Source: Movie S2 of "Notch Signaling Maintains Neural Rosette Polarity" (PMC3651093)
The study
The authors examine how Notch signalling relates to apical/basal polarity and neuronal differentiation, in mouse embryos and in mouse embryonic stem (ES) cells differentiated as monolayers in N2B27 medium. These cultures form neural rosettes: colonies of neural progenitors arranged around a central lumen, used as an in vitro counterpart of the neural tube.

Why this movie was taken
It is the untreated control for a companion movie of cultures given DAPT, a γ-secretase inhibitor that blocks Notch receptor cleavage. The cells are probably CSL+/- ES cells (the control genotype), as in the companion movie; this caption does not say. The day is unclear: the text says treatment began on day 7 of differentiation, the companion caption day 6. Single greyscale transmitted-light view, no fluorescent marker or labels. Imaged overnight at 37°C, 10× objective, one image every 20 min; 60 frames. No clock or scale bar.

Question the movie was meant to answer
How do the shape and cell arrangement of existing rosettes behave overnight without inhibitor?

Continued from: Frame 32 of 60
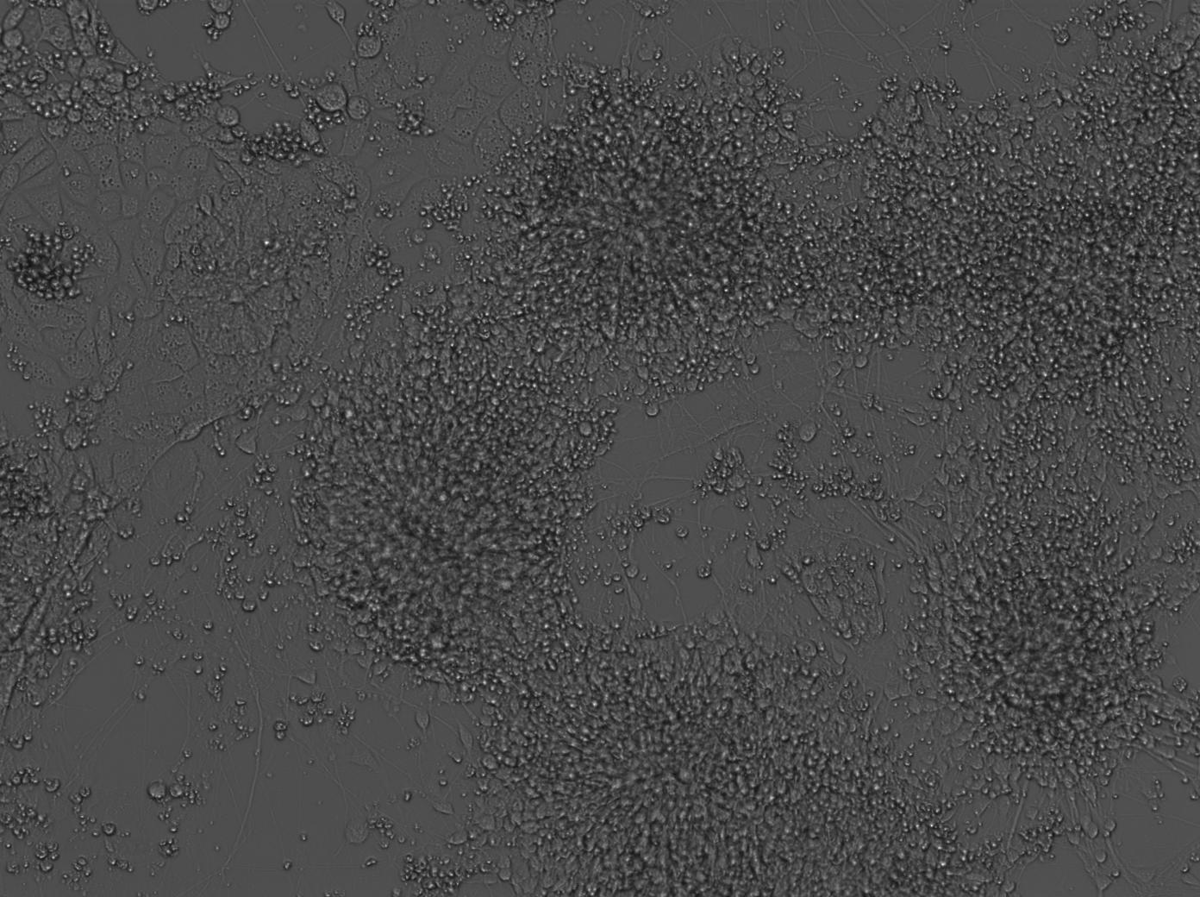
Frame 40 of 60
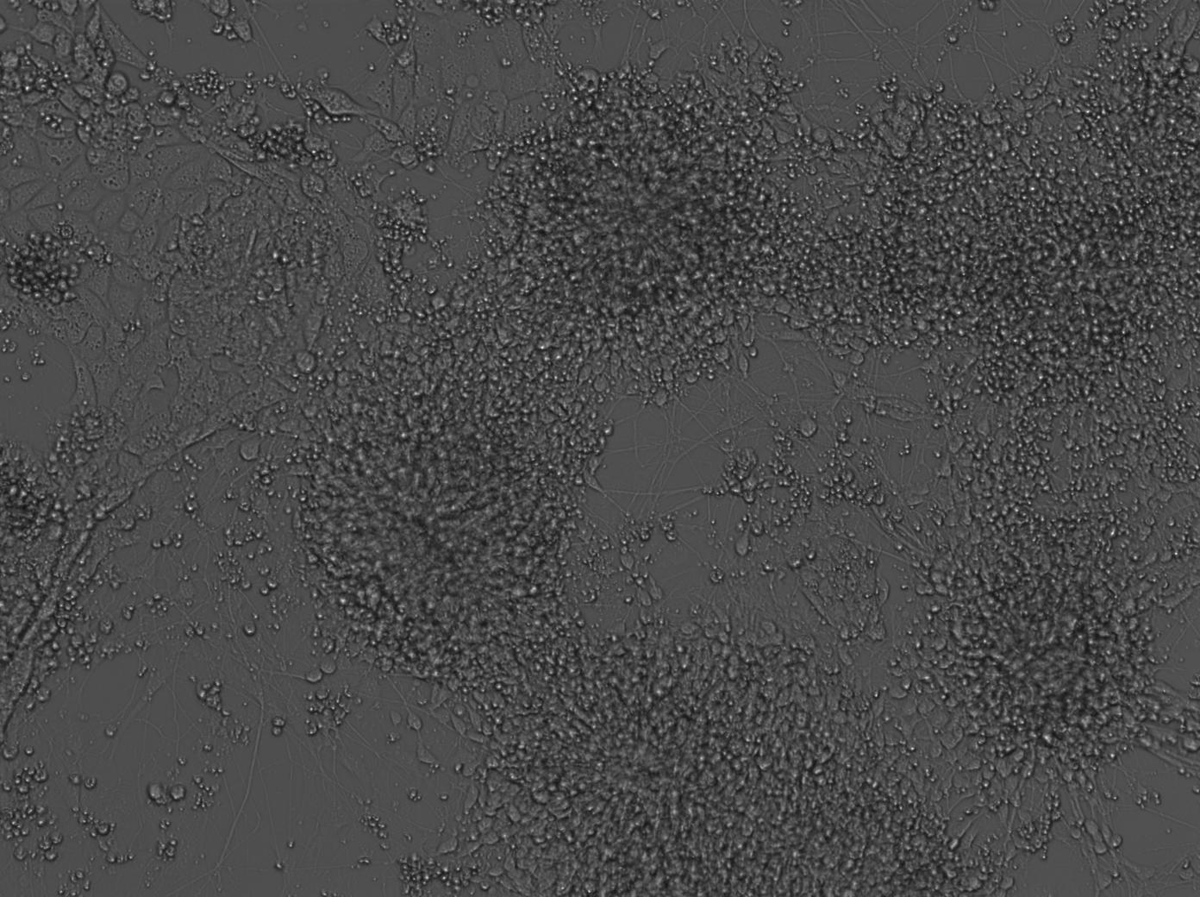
The rosettes keep their separate centres for another 160 minutes, while the tissue around them comes under visible rearrangement. In the left and lower-right colonies some elongated progenitors still point to a central region, and the lower colony's spokes remain clear, but the upper and left colonies show less radial alignment than in the first hours. Their coarser, rounder texture could reflect shifting or overlying cell bodies, so I would not infer a newly opened lumen. The bridge between the left and upper colonies persists, so its loosening has still not separated them.

Beside the upper colony's outer flank, the flat cells draw back and leave bare ground, with a clearer cell border facing it. Contractility within that sheet probably pulls it away, though migration would look similar. Beyond the left colony, the free border of the flat sheet straightens and runs into a thick cable further out, suggesting that both carry tension; the spindle-shaped cell on it is no longer distinct.

In the clearing, thin processes form a more visible mesh, and tapered cells point into it from the colony edges, probably young neurons extending neurites, though nothing here identifies their fate.

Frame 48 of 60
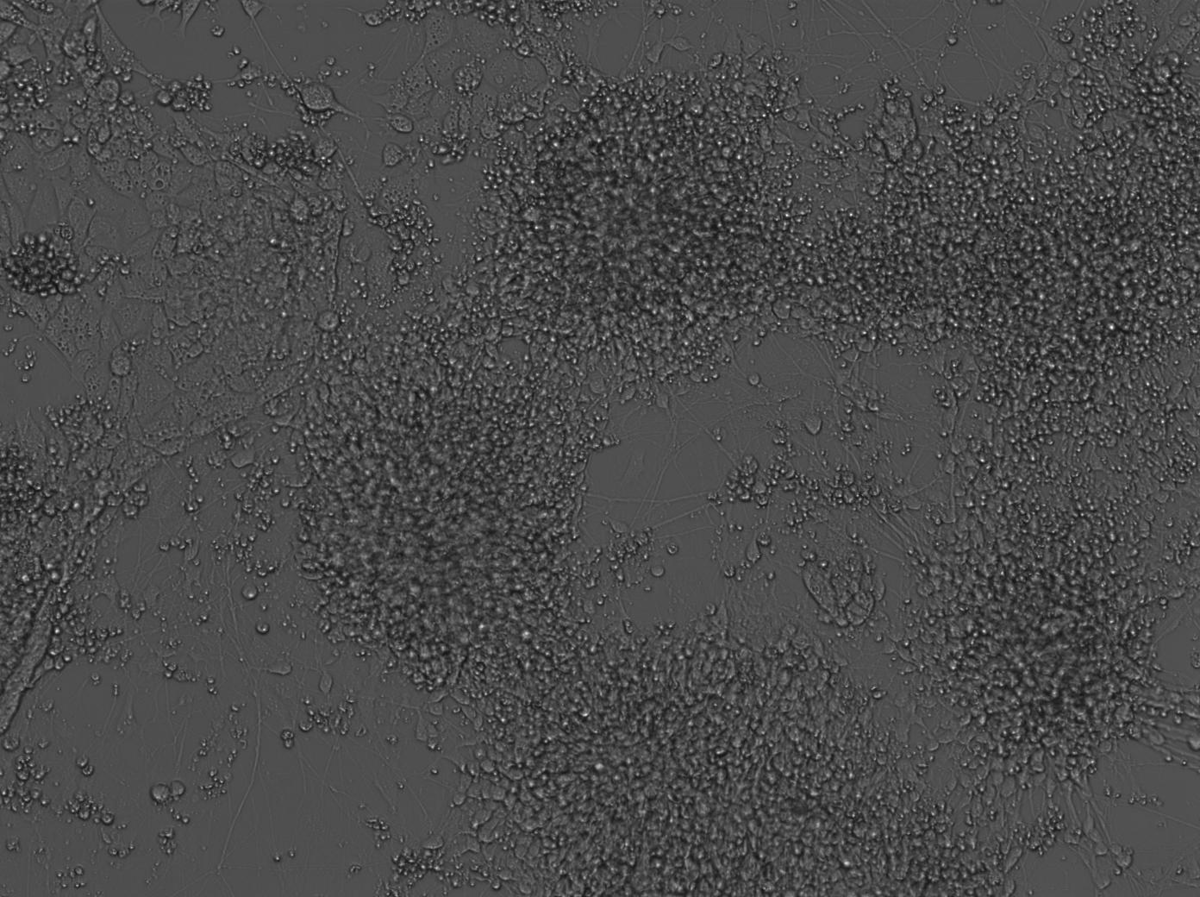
The tissue between the left and upper rosettes keeps thinning while both colonies hold their places. A small gap of bare ground has opened within their bridge in the last 20 to 40 minutes, with cells still joining the colonies on both sides. Tension from two cohesive rosettes probably draws bridge cells apart, though local migration or detachment could also do it.

The radial pattern weakens across the colonies. In the left one, spokes still traceable early in the interval give way to a granular pattern, with radial alignment down to about a third of its early level; the upper and lower colonies fall to roughly 60%. Cell outlines stay equally sharp, so focus is not a sufficient explanation. Progenitors may be losing their elongated, centre-directed shape, or rounder cells, such as newborn neurons, may be covering them. Transmitted light cannot say which, or whether apical junctions persist.

In the clearing, a faint flat patch near the lower-right colony gathers progressively into a compact, sharply bordered cluster, probably as cell adhesion and contractility overcome its grip on the dish. The flat sheet outside the bridge also develops a straight, taut-looking edge. Its border nearer the left colony becomes faint, while the thick cable further out persists.

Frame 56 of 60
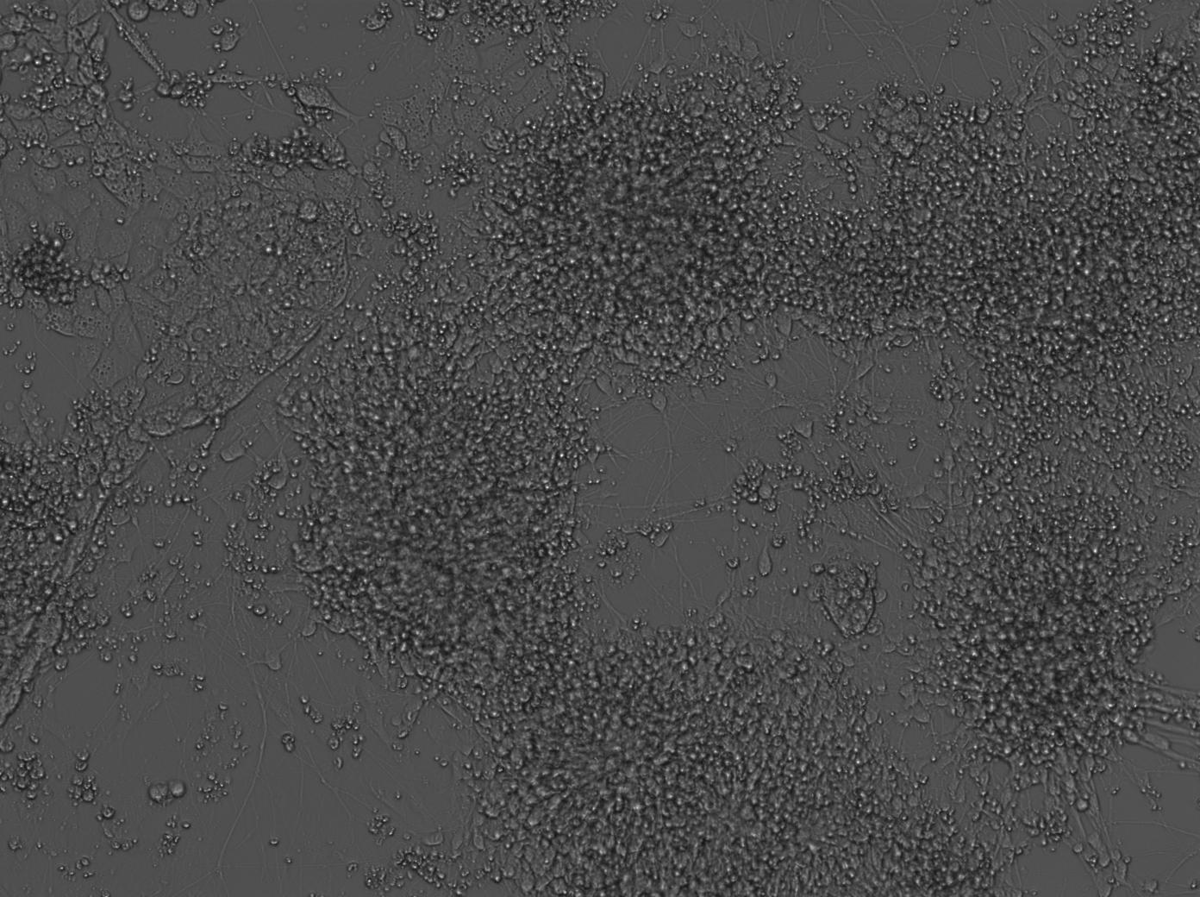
The rosettes keep their separate positions, and the bridge between the left and upper colonies repairs itself rather than parting. The gap stays small: flat cells appear in it, and by the end bridge cells largely cover it. Local spreading and migration probably offset tension from the two colonies. Inside the colonies the radial pattern does not recover. The left colony stays granular, with only short, scattered runs of aligned cells, and the upper and lower ones keep about half their early alignment. This sustained change fits progenitors rounding or being covered by other cells better than passing focus, but apical polarity itself is not visible.

The strongest mechanical change is in the flat sheet beside the left colony. Its faint border sharpens, first as a curved edge and then as a straighter, thickened cord running to the outer cable, with barer ground between cord and colony. Contractile tension along the sheet's edge probably draws it in, perhaps with neurites bundled along it. In the clearing, the recently gathered cluster tightens a little more. At the upper colony's margin, a smooth oval cell body stands out into the clearing on a long process that joins the mesh, probably a young neuron, though unmarked.

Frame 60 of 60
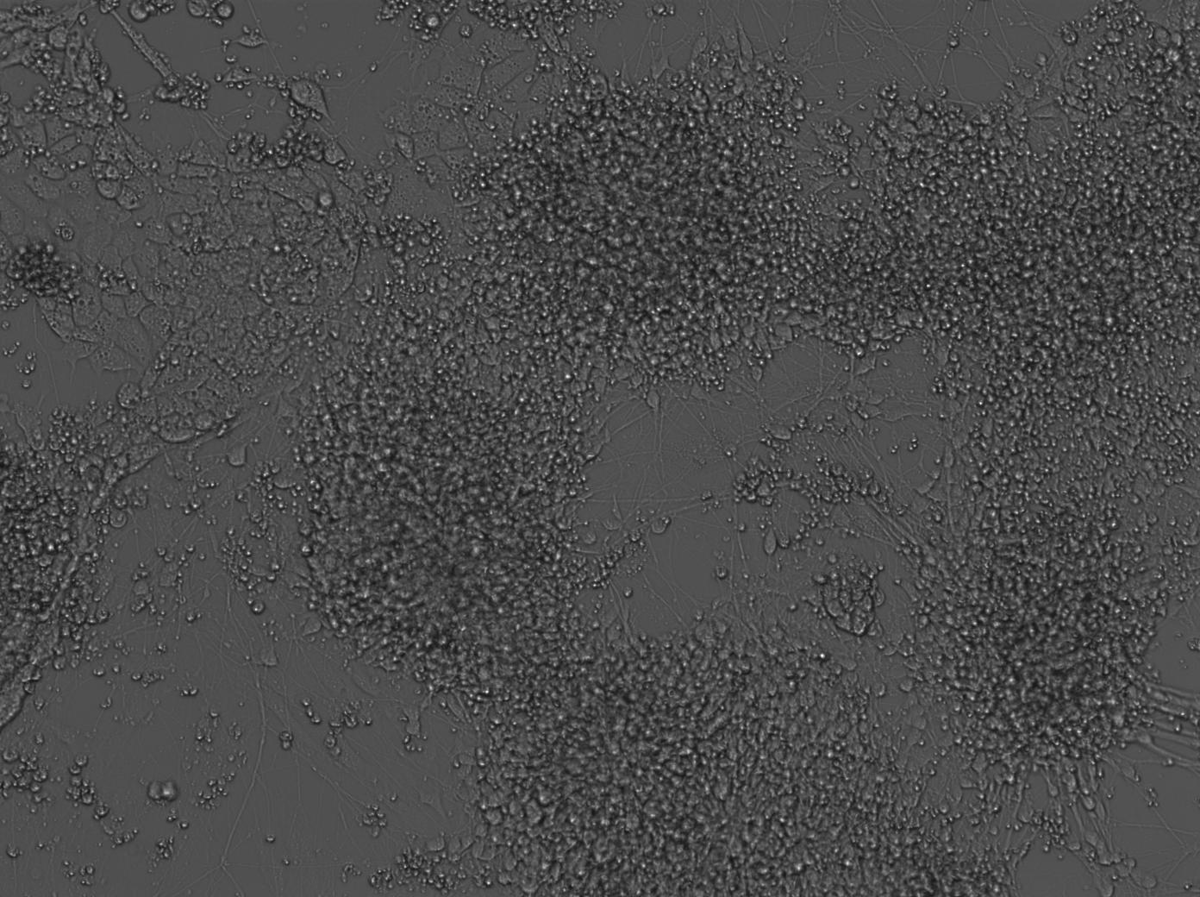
The rosettes end the night as separate, coherent colonies still joined by their bridge. More cells now pack over its former gap, supporting repair by local spreading or migration. The colonies remain densely packed to their centres, but their cells look mostly round: radial alignment is lowest in the left and lower colonies, about a quarter of its early level, and about half in the upper one.

The cord beside the left colony does not last. Its straight edge fades over the first 40 minutes, and sheet cells then lie closer to the colony where bare ground had been, while the cable further out persists. Probably tension was released and the sheet spread back. The gathered cluster in the clearing stays compact, and narrows a little as its cells round up and become individually distinct. Round bodies beside the left colony line up along a thin process.

Overall, untreated colonies keep their places and cohesion, while their visible spokes fade gradually over the second half of the night and their surroundings repeatedly contract and relax. The cohesion fits continuing cell adhesion. The fading could be progenitors losing radial shape or being hidden by accumulating cells. Neither Notch activity nor apical junctions are measured, so any role for Notch depends on comparison with DAPT.

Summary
Mouse neural progenitors form rosettes by pointing elongated cells toward a common centre. From other work on mouse ES cell rosettes, N-cadherin and other apical proteins gather at that centre, nuclei move between centre and edge, neurons collect at the periphery, and Notch signalling keeps progenitors from differentiating [PMC2709448]. Over about 19 h 40 min, the colonies here stay in place, separate and coherent. Spokes are clear for the first 8 h. They then fade, first in the left colony (from about 8 h), then in the upper and lower ones; after 16 h, radial alignment is about a quarter of its early level in the left colony, a third in the lower and half in the upper. Cell outlines stay sharp, so focus alone is unlikely; rounding of progenitors or covering by other cells could explain it. Compaction is modest and local, mainly one flank of the lower-right colony between 8 and 11 h and the left colony's fringe along the clearing.

The surroundings change more. The bridge between the left and upper colonies loosens by 7 h 40 min, opens a small gap by 15 h 40 min and is largely covered by 18 h 20 min. The flat sheet's free edge repeatedly tightens and fades, clumps of round bodies join and separate, a flat patch gathers into a cluster, and thin processes, probably neurites, form a more visible mesh. Adhesion and contractility probably drive much of this.

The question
The movie answers this partly. Without inhibitor, existing rosettes keep their positions, approximate outlines and separate identities overnight; none disperses or fuses (frames 1, 24, 40, 60). Their cell arrangement is less stable: spokes are clear in frames 1, 12 and 24, fainter by 40 and mostly granular by 60. The DAPT companion differs in manner: its best-seen rosette keeps its spokes for about 12 h, loses them within the next 2 h, and its centre opens into loosely spread cells. The controls fade gradually and stay packed to the centre. That contrast, one treated rosette against four control colonies, supports an effect of the inhibitor on cohesion more firmly than on spoke visibility. Polarity, lumens, differentiation and Notch activity are not measured.

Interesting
First, control spokes fade although the colonies stay whole. I am confident of the fading, unsure of the cause: loss of radial shape, overlying newborn neurons, or colony thickening. Confocal stacks through live membrane-labelled colonies, with N-cadherin, ZO-1 and Tuj1 staining at the start and end, would separate these.

Second, the bridge gap closes without the colonies parting or fusing. Bridge cells may balance tension between rosettes by spreading. I am fairly sure of the closure, unsure of the cause. Laser cutting, or mild myosin inhibition with sparsely labelled cells, would test it.

Third, the processes leaving the lower-right colony look thicker and more bundled by frame 60, and the flat patch in the clearing becomes a compact cluster that is still tight at the end. Neurites may fasciculate; the cluster could be adhesive aggregation, a new rosette or dying cells. I am moderately sure of the bundling and confident the patch gathers, not of either identity. Tuj1, Sox1 and cleaved caspase-3 staining, with longer imaging, would help.

